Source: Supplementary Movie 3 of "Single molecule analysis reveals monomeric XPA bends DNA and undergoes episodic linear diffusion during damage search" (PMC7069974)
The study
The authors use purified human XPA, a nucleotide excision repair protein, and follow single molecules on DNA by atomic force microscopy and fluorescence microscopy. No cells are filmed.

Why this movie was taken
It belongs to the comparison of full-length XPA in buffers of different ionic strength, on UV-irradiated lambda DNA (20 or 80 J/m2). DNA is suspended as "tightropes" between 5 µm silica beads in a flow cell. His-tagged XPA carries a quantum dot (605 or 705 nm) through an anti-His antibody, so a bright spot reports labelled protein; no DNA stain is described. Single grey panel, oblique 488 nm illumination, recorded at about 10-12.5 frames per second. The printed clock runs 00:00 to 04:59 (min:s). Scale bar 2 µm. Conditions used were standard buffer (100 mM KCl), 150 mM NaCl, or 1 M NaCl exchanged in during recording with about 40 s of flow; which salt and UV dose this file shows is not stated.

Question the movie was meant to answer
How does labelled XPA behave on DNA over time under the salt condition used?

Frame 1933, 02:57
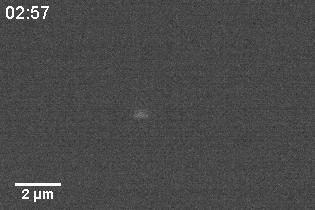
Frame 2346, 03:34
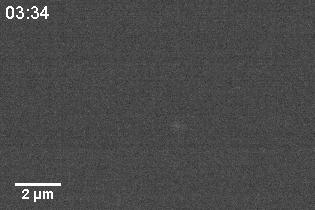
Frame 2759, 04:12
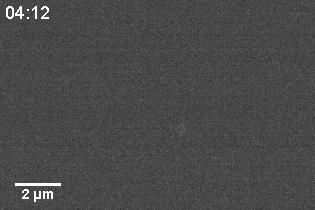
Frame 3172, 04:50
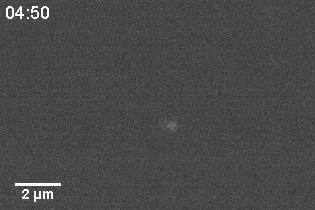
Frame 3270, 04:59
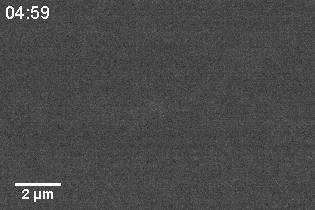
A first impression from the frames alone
A temporary barrier seems to close off the upper-left end of the run for about 38 s, close to the original binding site. In each earlier 38 s interval of fast motion, and again from 04:12 to 04:50, XPA crossed its original site about twelve times and went 0.3-0.4 µm beyond it. From 03:34 to 04:12 it was not clearly seen beyond the site at all. It came back to about 0.05 µm from it (for example at 03:50) and turned round, with an unchanged diffusion constant near 0.8 µm²/s. For a 2.2 µm run at this speed, positions become independent in under a second, so missing about a fifth of the run for 38 s by chance is very unlikely, and my note was too cautious on this point. The new limit lies close to the site that first held XPA. A possible explanation is that an unlabelled or dark XPA bound that site (a lesion or other preferred place), blocked the labelled one and later left. The site would then still be bindable even though the labelled XPA passes it freely at other times. Two cautions apply: the label was dim after 03:58, and the DNA drifted about 0.2 µm around 01:00, so the match to the original site is good to perhaps 0.1-0.3 µm.

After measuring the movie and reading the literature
A DNA-repair protein briefly avoids one DNA end
In very salty buffer, one fluorescent XPA repair protein racing along a stretched DNA went about 45 seconds with almost no visits to one end of its usual track; the lull is real in this one recording, but it fades in gradually and the published full-rate trace shows repeated near approaches, so a hard roadblock is not supported and chance cannot be ruled out.

Two tests that would settle this could not be run: tracking all original frames, and two-colour XPA. What follows is one episode of one molecule.

XPA sits still on UV-damaged DNA for about a minute. Then 1 M NaCl arrives and it runs rapidly back and forth over about 2.2 µm; the authors use such records to argue that XPA hops along DNA when salt weakens its grip. The first reader noticed that from about 03:34 to 04:12 XPA stopped visiting the end beyond its first binding site, and proposed a dark XPA acting as a roadblock.

The lull is in the pixels. In the available frames, one in six, 0 of 60 localisations lay beyond the site, against 7-10 in each other 38 s window. The sampled gap is 45.5 s; the next longest is 22 s. Summed light agrees without a detection threshold. Dimming does not explain the first half, where 2 of 47 frames were lost.

A hard wall at the site fits poorly. It should leave XPA free up to the site, but the first 0.6 µm inside held 10 of 72 localisations where 28% is expected. Supplementary Fig. 7c, a full-rate kymograph that matches this movie, shows about eight or nine approaches with tips of differing height, one at about 246.5 s reaching the site or slightly beyond. Frame 2701, at that moment, has a weak spot 0.26 µm beyond, above every background patch tested. Reading the kymograph by eye is good to about 0.1 µm, so earlier crossings remain undecided.

Chance is my leading explanation, but only at about 50%. The longest gap reaches this length in 0.3-1.3% of shuffles and about 1-14% of unobstructed simulations at D 0.5-0.8, before allowing for choosing the end and limit by eye. Against chance, at full rate and D=0.8 none of 400 simulated runs had a 45 s gap and at most 0.25% had 33 s, and the range of motion over 1.1 s shrank in the lull. A soft change in the DNA or its geometry therefore stays open at about 28%.

For a roadblock itself there is little: 1 M salt released XPA from this very site, no second molecule is seen, and Msh2-Msh3, another protein that diffuses faster in salt, passes obstacles. The nearest known case, SWR1 confined by dCas9, had the barrier visible. Neither of the two other movies contains a comparable run.

Verdict: a real lull, seen once and plotted without comment by the authors; its cause is untested and a roadblock is not supported. 'Not real' refers to the claimed barrier, not to the lull.

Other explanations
(a) Temporary soft change in the DNA or its geometry (slack, tilt, focus, bead contact) disfavouring the left third, about 28%. For: graded depletion and lower MSD; perpendicular line position drifts 1-2 px from about 180 s. Against: far end steady at 1.77-1.81 µm; the drift persists after the gap closes. Cause untested.
(b) Dark XPA or other protein as roadblock at or near the original site, about 12%. For: deepest clear sample before dimming is +0.05 µm; narrowed range; XPA was loaded at 3-4 nM, so dark molecules may exist (inference). Against: buffer was replaced by 1 M NaCl, under which XPA left that very site; 10/72 localisations just inside it where 28% is expected; an approach at or past the site; no second molecule seen, though a dark one could not be; a hopping protein may pass obstacles (inference from another protein).
(c) Missed visits from dim label as sole cause, about 5%. Against: 0/45 before dimming with 2/47 frames missed.
Other or mixed causes, about 5%.

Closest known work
PMC9365391 (opened, passages), nearest: dCas9 and nucleosomes confine 1D diffusion of SWR1, two colours, 3 bypasses in 106 encounters. Same: a bound protein would limit a 1D walker. Differs: barrier seen, 70 mM KCl, mainly sliding protein. New here would be only an unseen, reversible limit on XPA in 1 M NaCl, in one molecule, which is not established. PMC4742970 (opened, passages): Msh2-Msh3, whose D rises with salt, passes other Msh2-Msh3 and EcoRI(E111Q); Msh2-Msh6 is largely blocked by nucleosomes. PMC8602339 (opened, passages): review covering XPA on tightropes; unlabelled UV-DDB did not act as a roadblock for OGG1/APE1. PMC7069974 (source, opened): same experiment, no barrier claim found. PMC6895271 (abstract in search only, not opened).

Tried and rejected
Detection loss as sole cause (0/45 before dimming). Along-axis drift as cause (far end stable; paused site within about 0.04 µm along the axis until 60 s). Filter choice: same gap at SNR cuts 6 and 8, 49.4 s at 12. Full-rate frames through view_frames: only kept frames are served, so the published kymograph was read by eye, at about 154 display px per µm. Its time axis reads about 0.4 s early against the movie, judged from common excursions. Flat-wall simulation fits the observed quantiles poorly, hence the occupancy-based one. The plot for the other movies failed to draw; only its printed numbers are used. Not run: original full-rate tracking, two-colour XPA, a full-rate simulation with detection loss.

